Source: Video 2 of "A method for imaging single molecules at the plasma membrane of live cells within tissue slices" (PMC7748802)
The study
The authors label M2 muscarinic acetylcholine receptors in living heart tissue with a tightly binding fluorescent ligand, Cy3B-telenzepine, and use TIRF microscopy, which lights only a layer of roughly 100 nm next to the coverslip, to image and track single receptors in the plasma membrane.

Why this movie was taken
It sets two mouse preparations side by side: an isolated, cultured cardiomyocyte (left, going by the caption order) and a freshly cut ventricle slice from a mouse of the same age (right). Spots are labelled receptors; colours appear to be a pseudocolour scale of intensity (no key given; red appears brightest). An image of the standard deviation (SD) of pixel intensity over time is inserted at the end to map cell borders; it is a computed summary, not a later time point. Played at 0.5× real time, with a clock in seconds at top left; the exact frame interval is not stated for this movie. Scale bar 5 µm.

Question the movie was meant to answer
How do the density and movement of the receptors compare between the isolated cell and the heart slice?

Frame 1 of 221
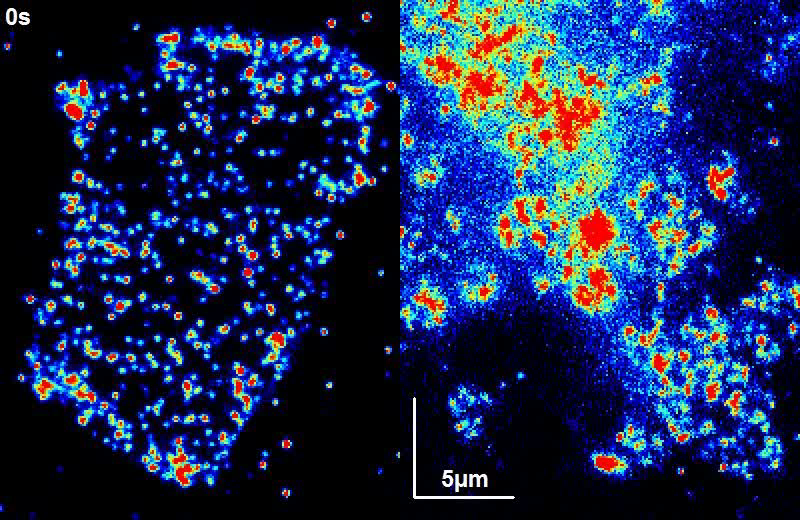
Heart muscle cells carry M2 muscarinic receptors across their surface membrane, ready to receive acetylcholine from parasympathetic nerves. When activated, M2 couples to Gi/o proteins, which lower cAMP and, most strongly in pacemaker and atrial cells, open potassium channels that slow the beat. Here the receptors are held by Cy3B-telenzepine, an antagonist, so the movie follows where unactivated receptors sit and how they wander in the lipid bilayer, not signalling. The experiment asks whether a cell taken out of the heart keeps the receptor density and mobility it has in tissue.

At time zero the isolated cardiomyocyte has spread its lower membrane flat on the glass, so receptors appear as hundreds of mostly separate spots across a footprint roughly 16 by 22 µm. Brighter groups at its margins could be receptor clusters or folded membrane. The few spots beyond the margin are probably ligand stuck to the glass.

In the ventricle slice, receptors resolve in patches, probably where uneven cell surfaces come within reach of the evanescent field; dark areas may simply lie too far away. Haze, likely scattered light or tissue autofluorescence, and saturated blobs make spot counts there unreliable. One frame cannot yet reveal movement.

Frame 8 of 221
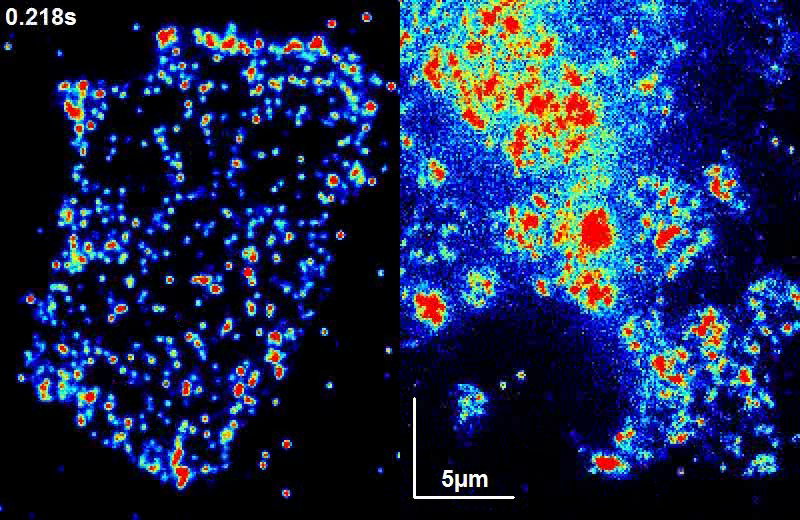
M2 receptors are wandering within the membrane of both preparations, and faster in the slice. In the isolated cardiomyocyte, about 0.2 s has largely rearranged the spot pattern through small frame-to-frame shifts with no shared direction, while the cell margin holds still. That fits thermal diffusion of individual receptors in the bilayer rather than membrane flow or contraction. The spread of its spots gives a diffusion coefficient near 0.1 µm²/s, about 0.3 µm of travel in this time, close to the 0.11–0.17 µm²/s reported for cultured cells and isolated cardiomyocytes (PMC3605596). Bleaching or blinking could account for some losses and gains, but not for the gradual shifts.

Spots beyond the margin keep their places, strengthening the idea that they are ligand stuck to the glass. A few bright spots inside also barely move; these may be anchored receptors or more stuck ligand.

In the slice, spots reshuffle within patches that stay put, and sooner: one extra frame removes about half of the moving pattern there, against a quarter in the isolated cell. Earlier tracking reported about 0.6 µm²/s in mouse heart slices (PMC3605596). The saturated blobs remain fixed and are probably not single receptors.

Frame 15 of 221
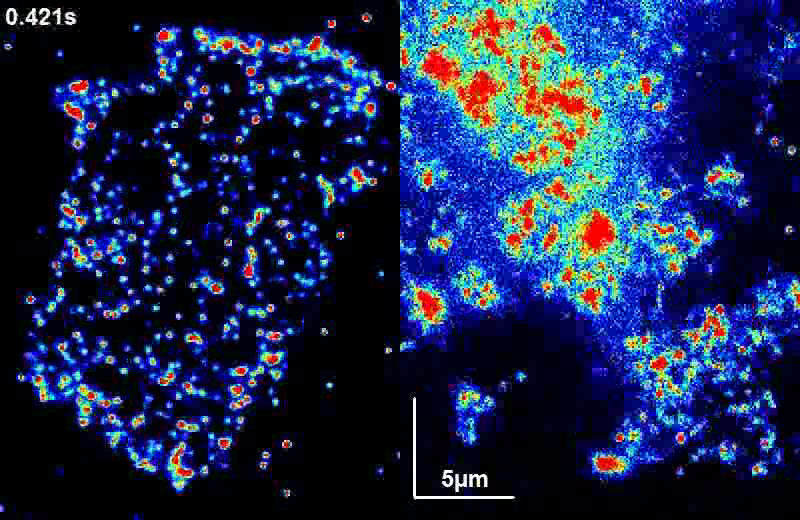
M2 receptors keep diffusing in both preparations, and in the isolated cardiomyocyte they clearly do not all move alike. Many of its dimmer spots lose their earlier arrangement within 0.2 s, while one spot of a bright pair near the middle of the cell stays exactly in place as its companion drifts against it and merges with it; a neighbouring bright group also holds. Those slow spots could be receptors held by the cytoskeleton or membrane folds, small clusters, or ligand stuck to the glass beneath the cell.

Other neighbours also merge and then part again within a few frames. M2 dimers that form and separate have been reported (PMC3605596), but two receptors passing closer than the optical resolution would look the same, so this is not evidence of binding.

In the slice, spots rearrange inside patches that largely keep their places, even in the small isolated patch, so receptors explore limited areas of membrane within TIRF reach. They do so faster: the moving part of the pattern halves in about 0.04 s, against about 0.09 s in the isolated cell. Some patches to its right look sparser, possibly from bleaching or receptors drifting out of reach.

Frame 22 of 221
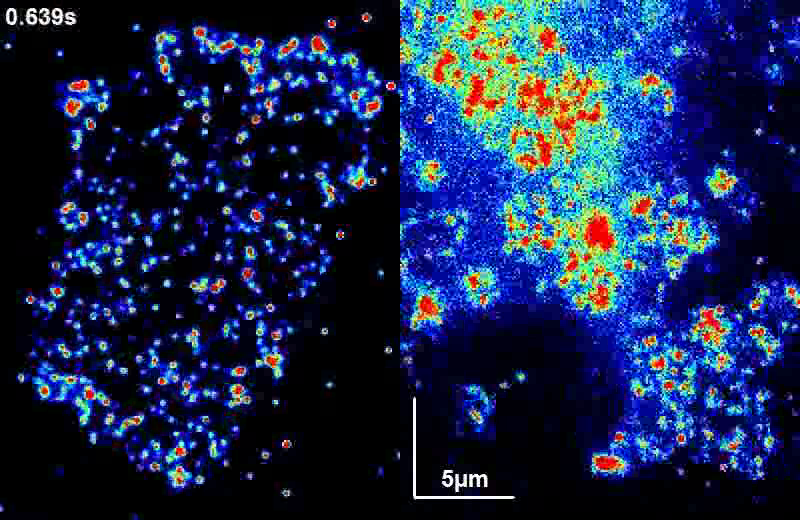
M2 receptors keep diffusing in both preparations, with no sign that the cells contract or shift. At about 30 ms per frame, a receptor in the isolated cell moves only about 0.1 µm per step at 0.1 µm²/s, which fits the small, undirected shifts that rearrange its spots while its outline holds. In the bright pair near its middle, one spot has not moved for over 0.6 s, so it is unlikely to be a freely diffusing receptor; its companion has merged with it and separated again.

In the slice, spots below the large saturated blob form a brief ring and then regroup, and those in the lower right patch also rearrange, so this tissue membrane looks more fluid still. The patches nevertheless keep their places. At the 0.6 µm²/s reported for slices, 0.6 s of free diffusion would carry a receptor about 1.2 µm, comparable to the smaller patches, so something limits where receptors are seen. That could be a true membrane boundary or simply where membrane curves out of TIRF reach. The small isolated patch has dimmed, probably through bleaching or receptors leaving that layer, while a spot beside it stays fixed, like stuck ligand.

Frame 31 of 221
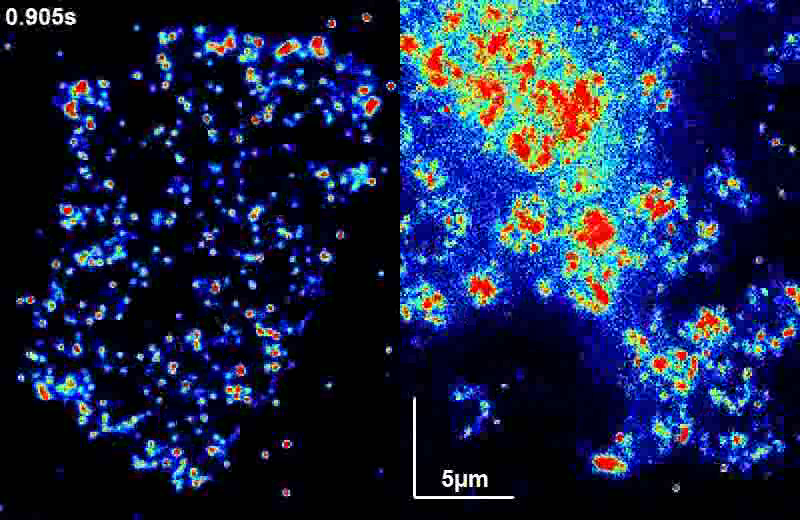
M2 receptors in both preparations gather and separate as they diffuse, so many bright groups are probably chance encounters, not stable assemblies. In the slice patch just right of the large saturated blob, receptors condense by 0.9 s into a dense group about 1.5 µm wide. Meanwhile a compact group farther right loosens into several dimmer spots, and a small group at the upper edge of the dark area condenses. At slice mobility a receptor covers about 0.8 µm in this 0.27 s, enough to explain all three as mixing within patches.

In the isolated cardiomyocyte, the bright pair near the middle loses its mobile member, while the other stays bright in exactly the same place. A slow bright neighbour, still present at 0.84 s, is gone by 0.91 s. Such abrupt loss in place suggests bleaching of one or a few Cy3B dyes; slow unbinding of telenzepine makes dissociation less likely. It does not say whether that spot was an anchored receptor or stuck ligand.

The slice's small isolated patch still holds shifting spots, so its earlier dimming was not a steady loss.

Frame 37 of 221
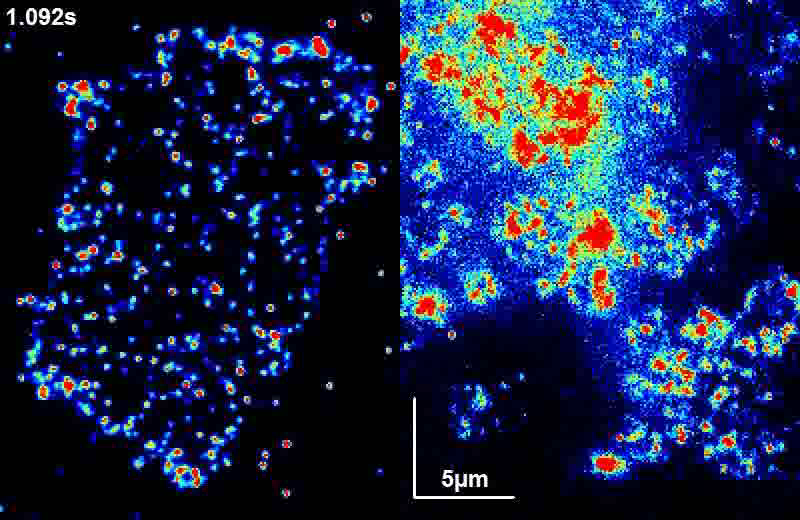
M2 receptors keep exchanging neighbours without changing the overall layout of either preparation, and the slice now supports reading its bright groups as passing encounters. The small group at the upper edge of the dark area, which had condensed by 0.9 s, opens into a loose ring of spots by 1.09 s, while the dense group right of the large blob breaks up into dimmer ones. A stable assembly should not disperse this fast, whereas receptors at slice mobility drift about 0.7 µm each in this interval. Earlier tracking in heart cells and slices likewise found no clustering (PMC3605596). The patches' approximate positions hold, so tissue movement is an unlikely cause, though small local changes in membrane height could still alter brightness.

In the isolated cardiomyocyte, interior spots reshuffle while several bright groups along the upper margin stay put, having outlasted most interior patterns. Membrane folds or edge structures probably concentrate or slow receptors there, but stuck ligand remains possible. At the lower tip, spots gather into a small ring, too recent to call a cluster.

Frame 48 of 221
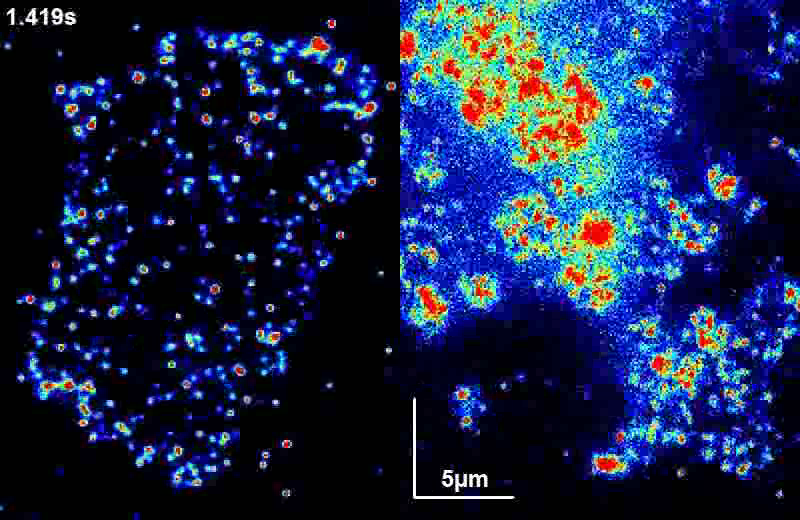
M2 receptors keep dispersing and regrouping, which confirms that the ring at the isolated cardiomyocyte's lower tip was a chance gathering: it loses its brightness and breaks into dimmer spots by 1.42 s. Bright spots at the upper left corner also thin out, while others form a short row along the lower left margin. One bright spot near the middle and another at the upper margin stay in place throughout, so slow sites persist among mobile receptors.

In the slice, the loose ring at the upper edge of the dark area condenses again, as expected if receptors share a small patch of membrane. A faint cluster at the far right brightens stepwise over about 0.3 s. Bleaching cannot do that; receptors converging or membrane settling closer to the glass could. The large bright region at the top changes its internal grain as well, so my earlier view that all saturated areas were fixed was too broad: this one probably contains crowded, moving receptors.

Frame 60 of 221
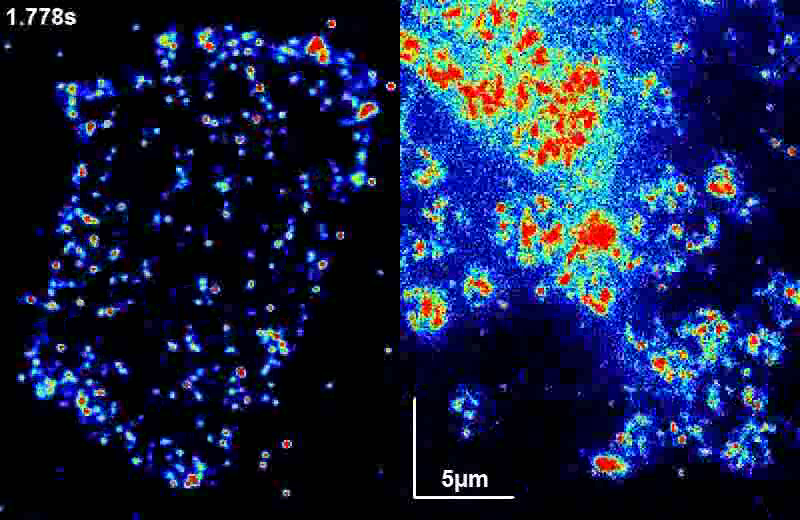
M2 receptors keep mixing within small areas of membrane in the slice, and the persistence of those areas is becoming informative. Over 0.36 s a compact group in the lower right patch opens into a loose ring about 2 µm across, and a dense group near the left edge also spreads into a rounder cluster. Spots left of the large saturated blob crowd together, then partly separate.

The small cluster at the upper edge of the dark area, about 1.5 µm wide, still has its place. By 1.8 s a receptor diffusing freely at 0.6 µm²/s, the reported slice value, would have wandered about 2 µm, more than the cluster's whole width, so it should have dispersed. Either its receptors are confined, perhaps on a small membrane fragment or bleb, or departures out of TIRF reach are balanced by arrivals.

In the isolated cardiomyocyte, the row at the lower left margin disperses, so it too was transient. Spots regroup at the lower tip, while the bright upper-margin group persists, still favouring a fold or slow site there.

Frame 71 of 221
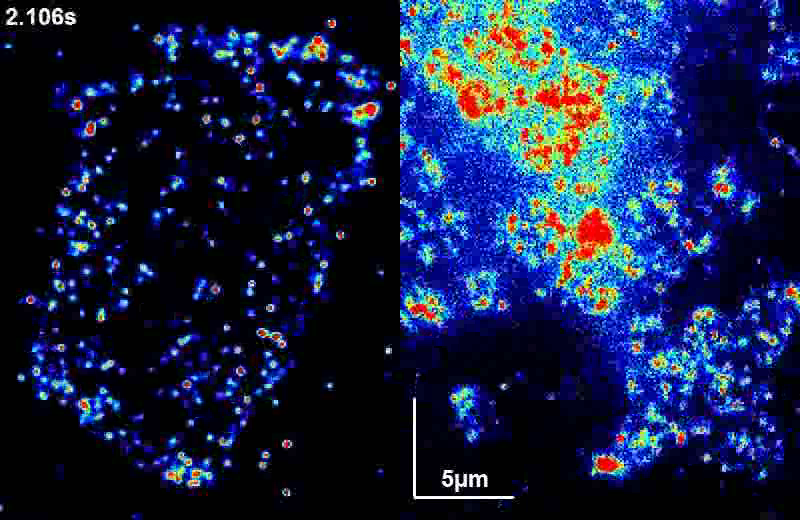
M2 receptors in the slice's lower right patch are spreading out again. Spots in its left half gather into a short bright row by about 1.9 s, the ring above it breaks open, and by 2.1 s both have given way to dimmer, scattered spots. This is probably more mixing by diffusion, with the ring no more lasting than earlier groups. The small isolated patch fades, then brightens in the same place, so bleaching alone cannot explain it; receptors may be converging or entering from membrane out of reach, or the membrane may be shifting in height.

In the isolated cardiomyocyte, the bright group near the upper right corner opens into several spots while spots gather at the lower tip. That weakens the case for a tightly bound cluster at the upper margin, though a fold could still hold them nearby. At least fifteen compact interior spots keep their positions, more than I first noted. They resemble the fixed spots beyond the margin, so many are probably stuck ligand, although anchored receptors remain possible.

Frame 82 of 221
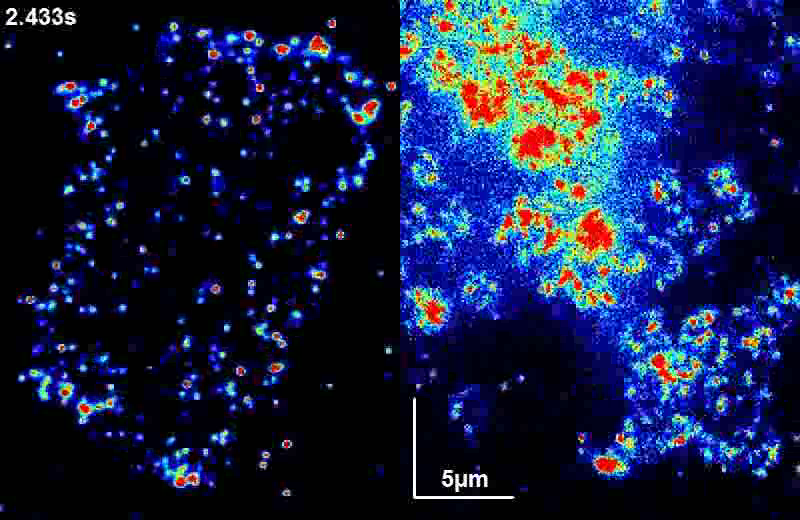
M2 receptors keep diffusing, but some groups are now re-forming near places where they dispersed before. In the slice's lower right patch, spots draw into a bright group in the left half by 2.23 s, and it is still there, changing shape, at 2.43 s. Above it, a ring about 1.5 µm across closes, opens and partly closes again. At the 0.6 µm²/s reported for slices a receptor crosses 0.3 µm in under 0.04 s, so a free chance group should scatter well before the 0.2 s this one lasts. The return to similar places therefore weakens my last reading of the ring as simple mixing: membrane curved toward the glass, or a boundary around a small area, may favour these sites.

In the isolated cardiomyocyte, the group near the upper right corner condenses again where it had opened, strengthening the case for a fold or slow zone there. Spots also gather at the upper left corner.

The slice's small isolated patch dims to a few spots; its earlier recovery argues against assuming bleaching.

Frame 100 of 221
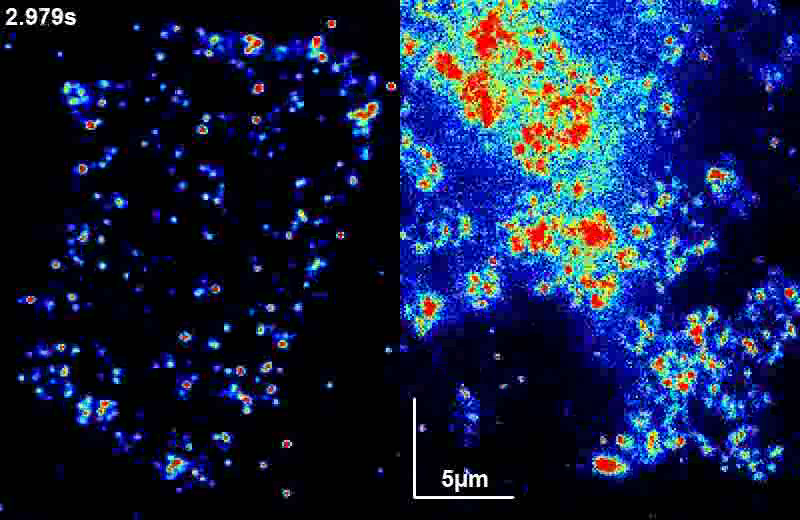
M2 receptors in the slice are loosening out of a dense group while staying in the same neighbourhood. In the lower right patch, the bright group holds until about 2.53 s, opens into a ring by 2.62 s, splits into two clumps by 2.70 s, draws together again near 2.9 s, and is a looser set of spots about 2 µm across by 2.98 s. At slice mobility a receptor would cover about 1.1 µm in this interval, so free diffusion easily explains the loosening but not why the spots stay in so small an area; a local boundary, or the edge of the membrane's contact with the glass, probably keeps the visible receptors there. The ring at the far right condenses by about 2.9 s.

Dense lumps in the slice's top region also break into smaller spots, supporting crowded, mobile receptors there. The large saturated blob below it changes outline too, so calling it fixed was too strong; the small bottom one still looks inert.

In the isolated cardiomyocyte, the group at the upper right margin opens, then condenses again in place, which still fits a fold or slow zone. Corner and tip groups loosen.

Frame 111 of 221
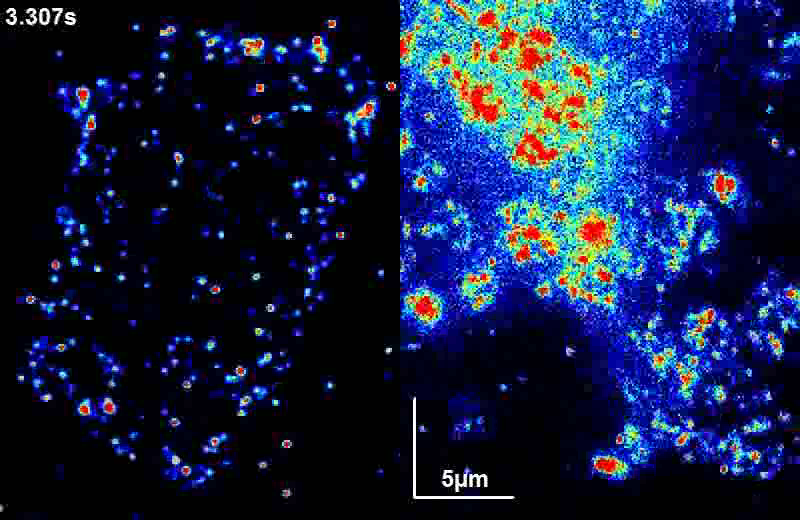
M2 receptors in the slice keep mixing within small neighbourhoods. At the upper left of the lower right patch, spots draw together by 3.09 s, stay close until about 3.18 s, then separate and dim, so this was another passing encounter. Right of the large saturated blob, spots briefly outline a ring about 3 µm across at 3.12 s. At slice mobility a receptor travels about 0.6 µm in the 0.14 s it took to appear, still less than half the ring's width, so one clump probably did not spread outward. More likely, spots already scattered there moved off the centre, or dimmed as membrane lifted from the glass. The left-edge cluster flickers without a clear trend.

In the isolated cardiomyocyte, spots condense again at the upper left corner, and the upper right group holds. Repeated gathering at margins favours local folds or slow zones over pure chance. The lower tip group loosens, while lower left spots tighten into two bright points, too new to call anchored.

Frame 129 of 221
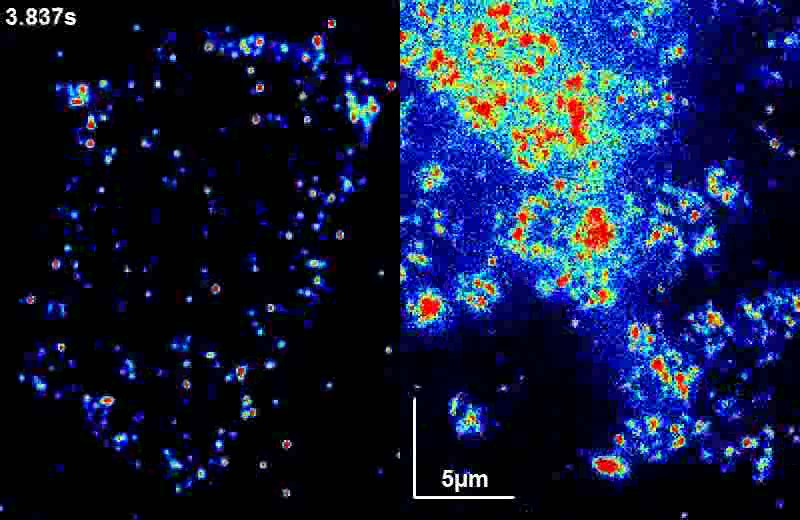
M2 receptors in the slice are refilling the small isolated patch, which was faint at 3.3 s, brightens from about 3.48 s and is nearly twice as bright by 3.84 s. A rise this sustained is more than flicker, and bleaching cannot produce it. With dark surroundings, receptors probably entered from membrane just out of TIRF reach, or that membrane settled closer to the glass.

Left of the large saturated blob, receptors crowd into a narrow group by 3.57 s, then open into a ring about 2.5 µm across by 3.84 s within much the same footprint. At slice mobility they travel about 0.8 µm in that time, so diffusion can account for most of this opening, with loss of central spots from view perhaps adding to it. The compact group at the upper right breaks into dimmer spots.

In the isolated cardiomyocyte, the two bright lower left points are lost as a pair, so that was a passing encounter. Its upper right margin group broadens in place, still consistent with a fold or slow zone.

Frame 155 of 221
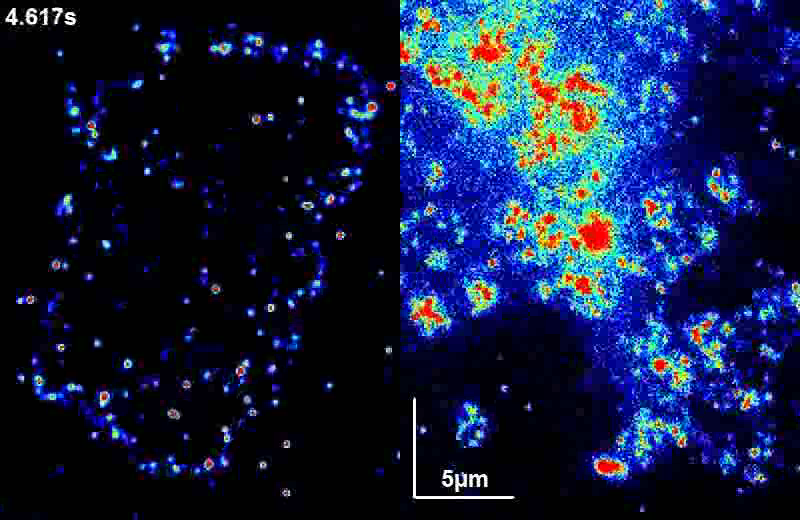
Labelled M2 receptors in the isolated cardiomyocyte now mark mainly its rim. Spots more than 2 µm inside the margin have fallen from about 170 at time zero to about 50, while the outermost micrometre still shows about 60 of its original 80; between about 4.2 and 4.6 s they line up more clearly along the upper, right and lower margins. Bleaching beneath the cell probably removed the interior signal, while unbleached receptors enter around the edge from membrane beyond TIRF reach. With the interior fading over about 2 s, a receptor at 0.1 µm²/s should get only about 0.5 µm inward before going dark. The cell's middle lifting off the glass, or upturned edge membrane crowding spots in projection, are alternatives. Resupply could also explain some marginal gatherings that I attributed to folds or slow zones.

In the slice, the large saturated blob becomes rounder and more solid, so receptors or membrane probably moved closer to the glass. The small isolated patch fades by about 4.1 s and recovers by 4.5 s, showing its earlier refill was not lasting. Other patches do not empty comparably, probably because faster receptors can refill such small areas from unlit membrane.

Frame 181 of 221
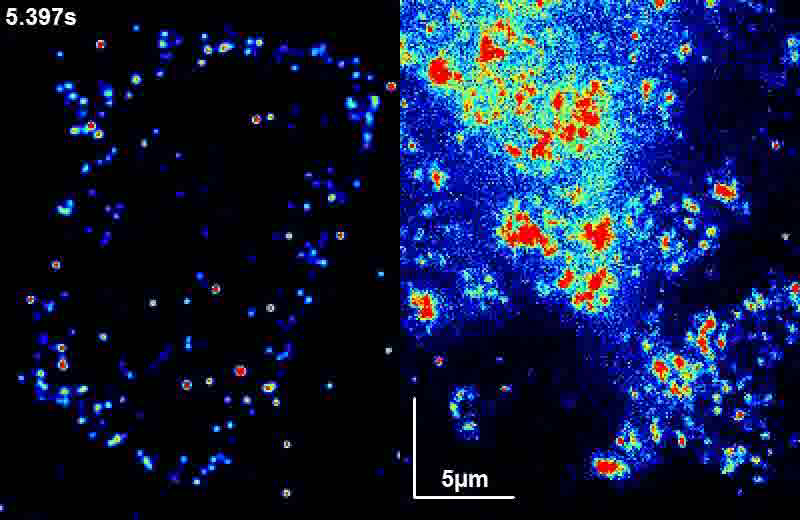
Labelled M2 receptors in the isolated cardiomyocyte remain concentrated along its rim, and the band holds for another 0.8 s while its spots reshuffle. This supports resupply: receptors entering at the edge probably bleach before getting far inward, since 0.1 µm²/s allows only about 0.6 µm of travel in this time. The upper right group rearranges into a short line along the margin. Beyond the cell, a bright spot appears by 4.90 s, goes dark at about 5.1 s and returns in the same place at about 5.3 s. It is probably one free ligand molecule that stuck to the glass and then blinked, although its first appearance could also be a dye already there recovering from a dark state.

In the slice, the large saturated blob stays solid until about 5.0 s, then becomes notched and irregular, so its consolidation was temporary and it probably holds crowded, mobile receptors. The group below it condenses and reopens, while receptors to its left gather into a bright mass by 5.4 s. Slice signal remains dense, but unequal bleaching or resupply makes this late contrast a poor guide to native receptor density.

